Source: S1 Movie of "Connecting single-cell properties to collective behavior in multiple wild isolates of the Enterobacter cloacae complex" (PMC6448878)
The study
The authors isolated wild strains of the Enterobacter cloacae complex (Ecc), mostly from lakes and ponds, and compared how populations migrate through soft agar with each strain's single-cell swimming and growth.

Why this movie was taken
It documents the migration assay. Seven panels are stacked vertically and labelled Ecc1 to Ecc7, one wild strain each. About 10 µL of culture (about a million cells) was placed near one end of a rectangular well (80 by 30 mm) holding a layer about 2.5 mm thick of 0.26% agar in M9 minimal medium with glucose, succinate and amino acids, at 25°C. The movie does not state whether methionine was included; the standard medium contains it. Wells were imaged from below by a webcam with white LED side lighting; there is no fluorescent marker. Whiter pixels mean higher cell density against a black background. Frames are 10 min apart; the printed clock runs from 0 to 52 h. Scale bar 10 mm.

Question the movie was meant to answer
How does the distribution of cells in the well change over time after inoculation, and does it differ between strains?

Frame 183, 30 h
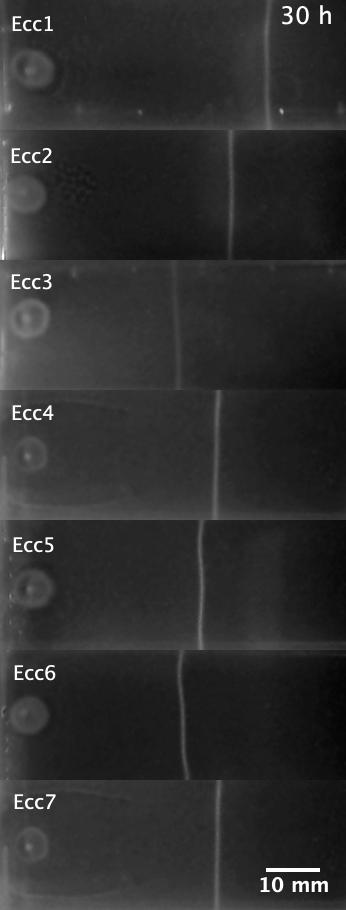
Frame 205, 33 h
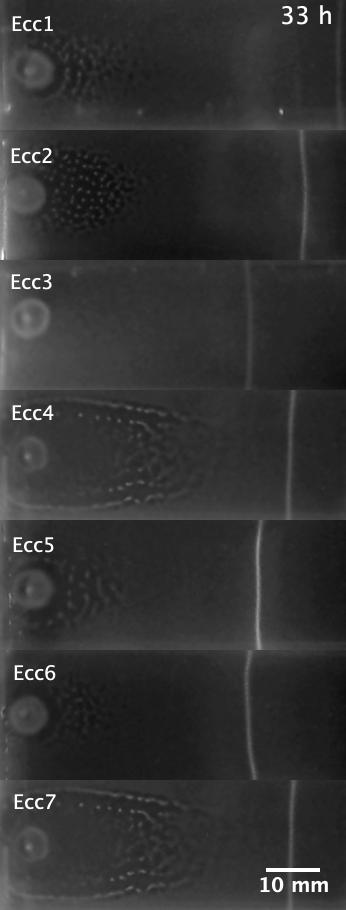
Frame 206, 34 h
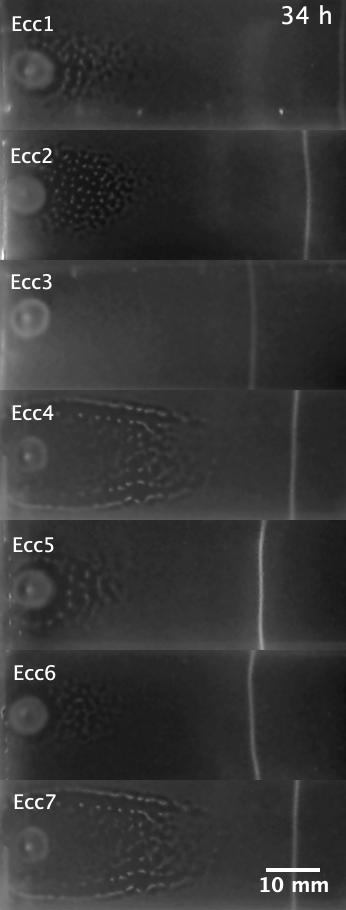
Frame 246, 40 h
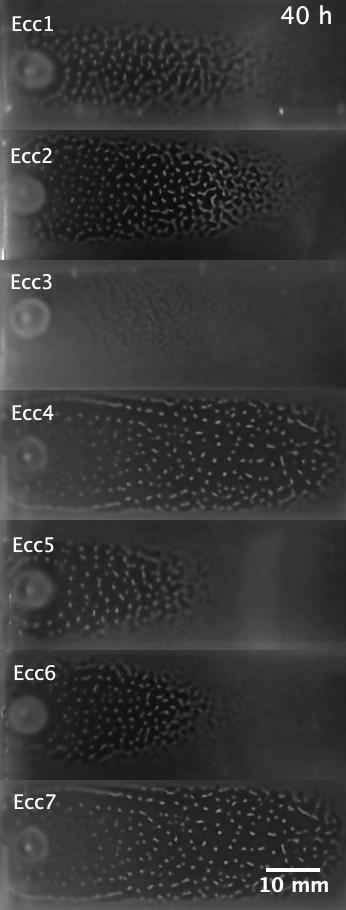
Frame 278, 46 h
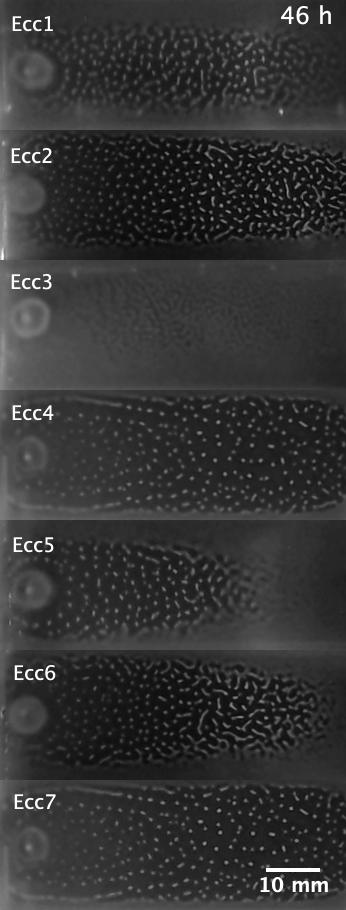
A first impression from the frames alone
Clumping spreads as a wave that is not timed by passage of the dense band. Frames: clumping moves down each well hours after the band, but the lag is about 10-11 h in Ecc1 and Ecc5, shrinks with distance to about 7 h in Ecc6, and is only 4-6 h in far Ecc4, where much of the middle patterns almost together. Ecc6's pattern edge (about 4 mm/h) outruns its earlier band speed, while clumps barely move. This is therefore a wave of onset and not of travelling cells. Inference: the clock may be set by arrival of the dilute haze, local growth, or exhaustion of a nutrient or oxygen. If the haze gains on the band with distance, time since haze arrival could be the more constant interval.

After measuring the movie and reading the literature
Clumps appear hours behind the swarm band
Hours after a dense band of swimming bacteria has passed, the cells it left behind gather into nearly motionless clumps in a spreading wave, whose delay behind the band was steady within 3 of 6 wells and drifted with distance in the other 3.

In soft agar these bacteria send out a dense band of swimming cells that travels down the well. The cells it leaves behind later gather into small clumps. The first reader saw clumping advance as a wave and argued that passage of the band does not time it.

The evidence against that claim comes first. In 3 of 6 distinct wells (Ecc1, Ecc2, Ecc3) the midline delay behind the band shows no trend with distance; Ecc1 is steadiest, 13.0 h with a spread of 0.33 h. Arrival of the dilute haze, the suggested alternative clock, is steadier than the band in only 1 of 6 wells (Ecc5); the band is steadier in 4, and Ecc2 is undecided.

Other measurements speak for the reader. The delay drifts in 3 of 6 wells: it falls strongly in Ecc4 (about 11 to 4 h), falls slightly in Ecc6 and rises in Ecc5. Near-wall rows clump 1.2-5.4 h after the midline at both walls in 3 of 6 wells (Ecc2, Ecc5, Ecc6), though band and haze reach them within an hour of the midline. Ecc1 is clear at one wall only, Ecc3 is too faint, and Ecc4 is reversed near the inoculum. So arrival of the band cannot be the only clock.

The wave itself is seen in 6 of 6 wells, and it is a wave of onset: clumps that could be followed moved at most 0.016 mm/h at the median, while the onset edge typically moves millimetres per hour. Correcting for lighting leaves the delay within half an hour in five wells; in faint Ecc3 it shifts by about two hours. Ecc4 and Ecc7 show one and the same well, so there are six wells, one per strain, and no replicates.

The cause is untested. Food, oxygen, signals and true density were not measured, and brightness cannot stand in for density because lighting jumps. I infer that cells left behind clump by themselves once the local culture has matured (0.75). A front in which clumps trigger their neighbours is not excluded (0.15).

The source paper analyses only the band; none of its five figures nor the two supplement pages viewed shows clumps, and its assay figure ends at 24 h. But the same laboratory had already described the sequence in one strain, in the same medium: band first, then nearly immobile aggregates spreading out from the inoculum. It also showed clumping without any band in mixed cultures, beginning before its liquid cultures stopped growing. Left as new are only the timing details, of modest interest until replicated.

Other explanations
1) Strict fixed delay after local band passage. For: no midline trend in 3 of 6 wells; SD 0.33 h in Ecc1. Against: trend in 3 of 6; wall delays in 3 of 6 with band times within 0.5 h. As sole clock 0.1.
2) Fixed delay after haze arrival (reader's suggestion). For: steadier in Ecc5 (SD 0.44 vs 0.80 h). Against: band steadier in 4 of 6; wall delay exceeds haze delay in 3 of 6. Haze timing is itself biased by a stationary bright stripe. 0.1.
3) Uniform clock time. For: steadiest in Ecc4. Against: onset later by 2.7-4 h per 10 mm in 5 of 6 wells. 0.02.
4) Moving cells or clump train. Against: median clump speed at most 0.016 mm/h. 0.02.
5) Clumping that triggers its neighbours, a self-spreading front. For: convex front in most wells; the wall delay in Ecc2 and Ecc6 falls with distance, as flattening would give. Against: it is still 1.0-3.3 h at 45-60 mm, whereas the band was flat by about 25 mm. Not excluded, 0.15.
6) Lighting or display artefact. For: shared brightness steps at frames 205-243, a bright stripe. Against: lighting-normalised contrast gives the same lags in 5 of 6 wells within 0.5 h (Ecc3 shifts by 2.2 h); no image shift at the frame jumps. 0.03 for the wave, more for Ecc3's numbers.
7) Wall effects such as deeper agar or different oxygen: plausible, untested; Ecc4 goes the other way near the inoculum.

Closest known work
NEAREST, PMC6098138 (opened, passages; same laboratory, 2018). SAME: medium, 0.26% agar, 25 C, 10^6-cell inoculum; band first, traversing the plate for 12-14 h, then nearly immobile millimetre aggregates starting at the inoculation site and spreading outward, later disintegrating; four replicate plates. DIFFERS: one strain, round plates; in the passages read, no lag per position, no haze or wall timing. LEFT AS NEW: the lag numbers for six wells, its drift in three, the wall differences.
PMC8759663 (opened; 2022). SAME: E. cloacae aggregates, slow (0.050 mm/h), non-swimming cells inside. DIFFERS: uniformly mixed cells, so no band and no wave from an inoculum.
PMC3789734 (opened, passages). SAME: ring leaves stationary spots through self-attraction. DIFFERS: E. coli simulation, no long delay measured in the passages read.
PMC5056481 (not opened, abstract only): E. coli autoaggregation by chemotaxis to autoinducer 2.
PMC1299514 (tried, not in the open collection).

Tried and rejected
Absolute contrast threshold: unstable at dust and bright spots. Ecc7 as a replicate: rejected, same well as Ecc4; whole-image correlation (0.16-0.50) was inconclusive, so spots were matched. My earlier statement that four wells have late walls: narrowed to three at both walls plus one wall in Ecc1 after testing walls separately. Ecc3 wall values of -13 to -15 h at half threshold: 1-2 positions, artefact. Haze 20% rise: noisy. Brightness as a density clock: not attempted, lighting uneven and stepped.

